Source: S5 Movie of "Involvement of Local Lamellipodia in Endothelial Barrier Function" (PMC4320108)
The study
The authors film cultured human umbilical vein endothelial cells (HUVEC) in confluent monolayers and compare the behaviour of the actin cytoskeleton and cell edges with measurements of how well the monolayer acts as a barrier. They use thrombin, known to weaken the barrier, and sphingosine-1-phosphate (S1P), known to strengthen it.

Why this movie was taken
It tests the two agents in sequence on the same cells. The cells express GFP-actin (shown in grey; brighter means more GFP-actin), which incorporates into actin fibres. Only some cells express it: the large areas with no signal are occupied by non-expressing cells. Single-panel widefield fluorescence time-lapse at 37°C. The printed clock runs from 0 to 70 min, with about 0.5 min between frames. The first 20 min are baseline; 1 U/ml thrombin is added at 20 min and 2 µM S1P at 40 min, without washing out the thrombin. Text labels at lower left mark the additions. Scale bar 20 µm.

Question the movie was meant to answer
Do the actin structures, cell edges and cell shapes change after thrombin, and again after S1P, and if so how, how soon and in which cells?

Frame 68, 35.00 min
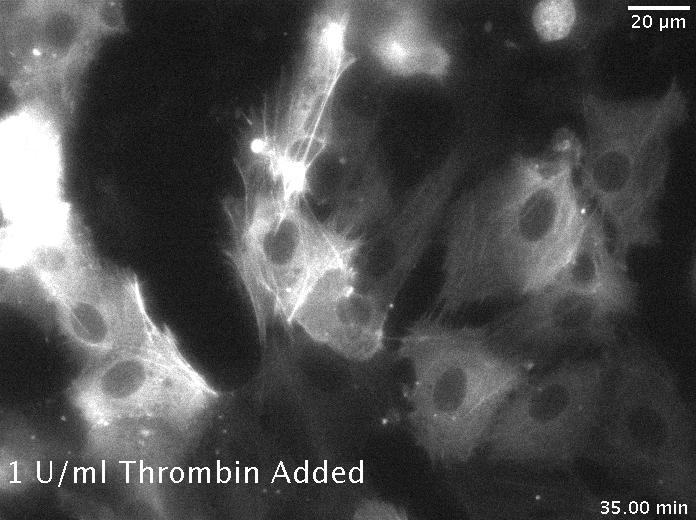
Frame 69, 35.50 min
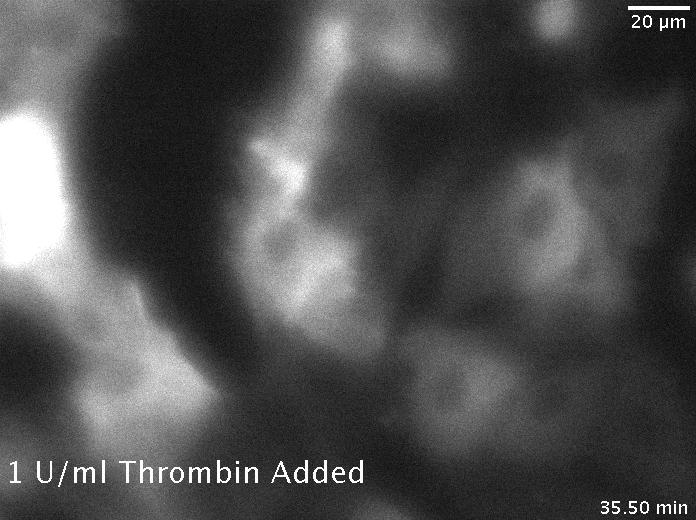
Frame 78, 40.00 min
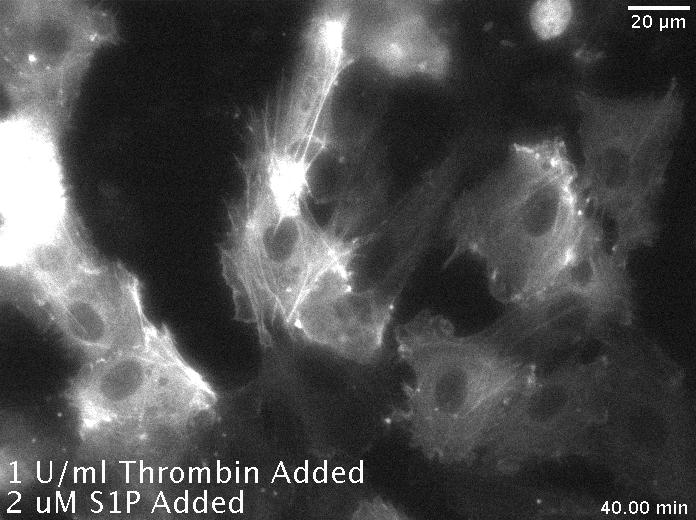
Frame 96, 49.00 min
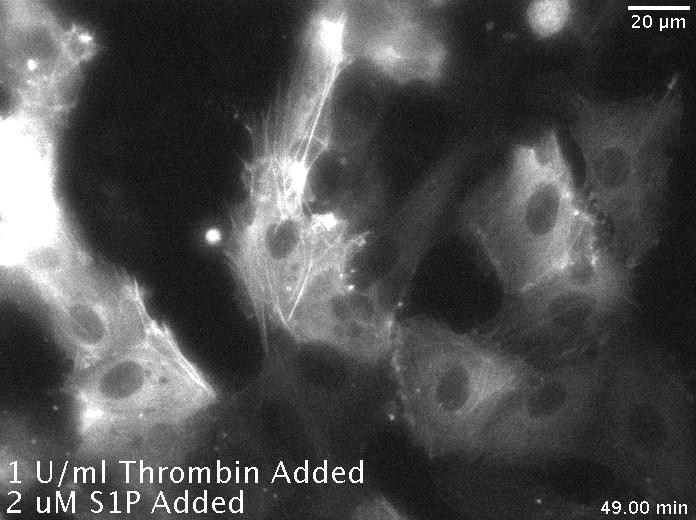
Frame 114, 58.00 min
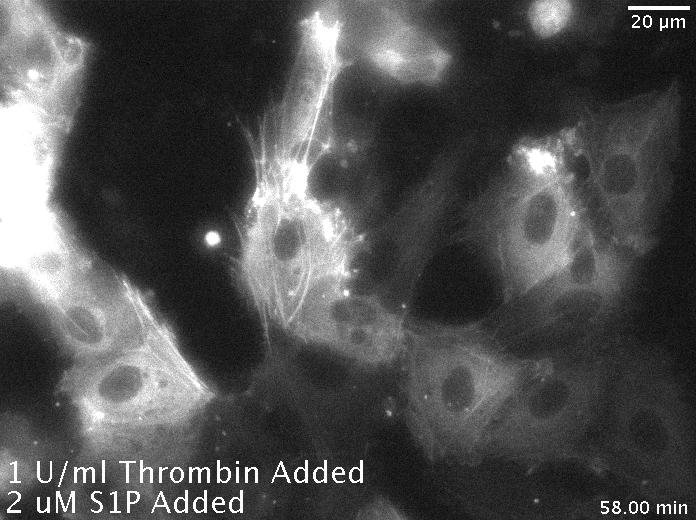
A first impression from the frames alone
The barrier-strengthening agent is followed by net contraction, and the opening is largest about 7.5 min after S1P. Seen: after the edge pulse at 40-42.5 min the large weak expresser narrows, its upper slit enlarges, and the oval reaches about 650 µm² at 47.5 min by the earlier measurements, larger than at any time under thrombin alone. The central cell's new sheet also withdraws. Background knowledge: S1P activates RhoA in HUVEC as well as Rac1. Inference: S1P may add contraction to a thrombin-tensed cell, so barrier gain and edge position can briefly go in opposite directions. Remaining thrombin tension could explain it without S1P.

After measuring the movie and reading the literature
Gap opened before S1P, then briefly slightly bigger
A hole beside one vessel-lining cell opened under thrombin before S1P was added; S1P-induced sheets covered part of it and then pulled back, leaving it at most about a tenth larger than before for a few minutes, with no overall shrinkage of the labelled cells.

The control that would decide the cause, thrombin followed by vehicle, was not filmed, and no inhibitor was used with this sequence. What follows is therefore about what moved and when; whether S1P caused the extra retraction is untested.

The claim is that S1P, which strengthens the barrier, is followed by net contraction, with the opening largest about 7.5 min later. The timing of the maximum is right. Most of the rest is not.

The hole was made under thrombin. It measured 235 µm² at 37.0 min, 472 half a minute later and 638 at 39.5 min, before the S1P label, as one cell's margin sprang back. Thrombin alone also opens a gap in S2/S3, 19-21 min after addition, which then mostly closes; Fig 1A shows the same gap.

After S1P, sheets covered about 150 µm² of the hole and withdrew, so that its area went from 500 µm² at 42.5 min to 688 at 47.5. The excess over thrombin alone is 5-11% at fixed thresholds, 0-6% after allowing for a background drop and 6-10% with consensus masks. It then fell to 390 and rose again to about 546, so edges were cycling.

Net contraction is not seen. Of six labelled cells whose edges could be tracked, one ended more than 1 µm inside its pre-S1P line, by 2.3 µm; two moved in by 0.6-0.8 µm, one did not move and two moved out. A neighbouring sector of the retracting cell did not overshoot. Total labelled area fell under thrombin and not after S1P. The slit was smaller, not larger, in the claimed window and widened only at 50-53 min.

S1P alone can shrink these cells. In S4 all three measured areas fell, to 0.77, 0.63 and 0.89 by about 10 min after S1P, though the frames before S1P are blurred. S8 gave no usable measurement. The S4 legend reports retraction, Fig 2A reports withdrawal of the sheets, and S1P keeps RhoA-GTP high to 10 min. The same group later described spreading and then contraction after 2 µM S1P (PMC4871357). Against a general widening, S6 and S7 Figs show no significant change in withdrawal distance.

What is left is one cell's small overshoot, which may be S1P contraction, lingering thrombin tension or ordinary cycling. Resistance was recorded on other monolayers, so the mismatch between barrier and edge is inference. I score it low.

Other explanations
1. S1P adds contraction to a thrombin-tensed cell (first reader). For: S4, 3 of 3 areas shrink; S1P raises RhoA-GTP and MLC phosphorylation. Against: 1 of 6 cells here; no loss of labelled area; the slit closes first. About 40% as a contributor to the overshoot, under 10% as the main cause.

2. Residual thrombin retraction. For: the weak expresser's edge drifts inward to the end of the movie (26.7 µm at 66-70 min); with thrombin and no S1P, resistance keeps falling until about 33 min (Fig 3A). Against: the one thrombin-only gap is closing at the matching time, though it is a different field. About 45%.

3. Background or threshold artefact. For: floor correction cuts the excess to 0-6%. Against: consensus masks still give 6-10% and show newly exposed ground. Explains part of the size, not the event.

4. Normal protrusion-retraction cycling. For: the oval falls and rises again at 51.5 and 62 min; the thrombin-only gap in S3 also rebounds slightly while closing (335 to 476 px). About 40% as a contributor. Rivals 1, 2 and 4 can act together.

5. The oval is filled by an unlabelled cell or sheet. Untested; no membrane marker.

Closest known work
PMC4871357 (same group, 2016; opened) is the nearest: 'we showed that 2 μM S1P caused initial, rapid spreading and subsequent contraction of endothelial cells', citing the source paper, with RhoA activity raised by S1P. Same agent, dose, cell type and sequence; no thrombin first.

PMC4320108 (source; opened): S4 legend and Fig 2A report the same sequence for S1P alone, and the S5 legend reports retraction under thrombin.

Left as new: only the time course of one oval in thrombin-treated cells and its 0-11% overshoot in one cell, cause unknown. Not opened, seen in search only: PMC8369898 (thrombin, S1P/S1PR2 in HUVEC), PMC4750094 (thrombin MLC di-phosphorylation).

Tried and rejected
Fixed thresholds alone: background fell at frame 77, so floor-corrected and consensus masks were added. Edge tracking of the lower cell's left side and the upper-right cell failed and is not counted. An automatic dark-area measure in S8 jumped between about 14,000 and 32,000 px and is not used. First S4 per-cell segmentation merged neighbours; boxed areas were used, which include some neighbour signal, and S4 is out of focus before S1P. The weak expresser's whole area could not be isolated from overlapping neighbours. Kymographs at seven edges showed no uniform retraction after S1P. Two searches on S1P2/S1P3 contraction and traction force found nothing closer.

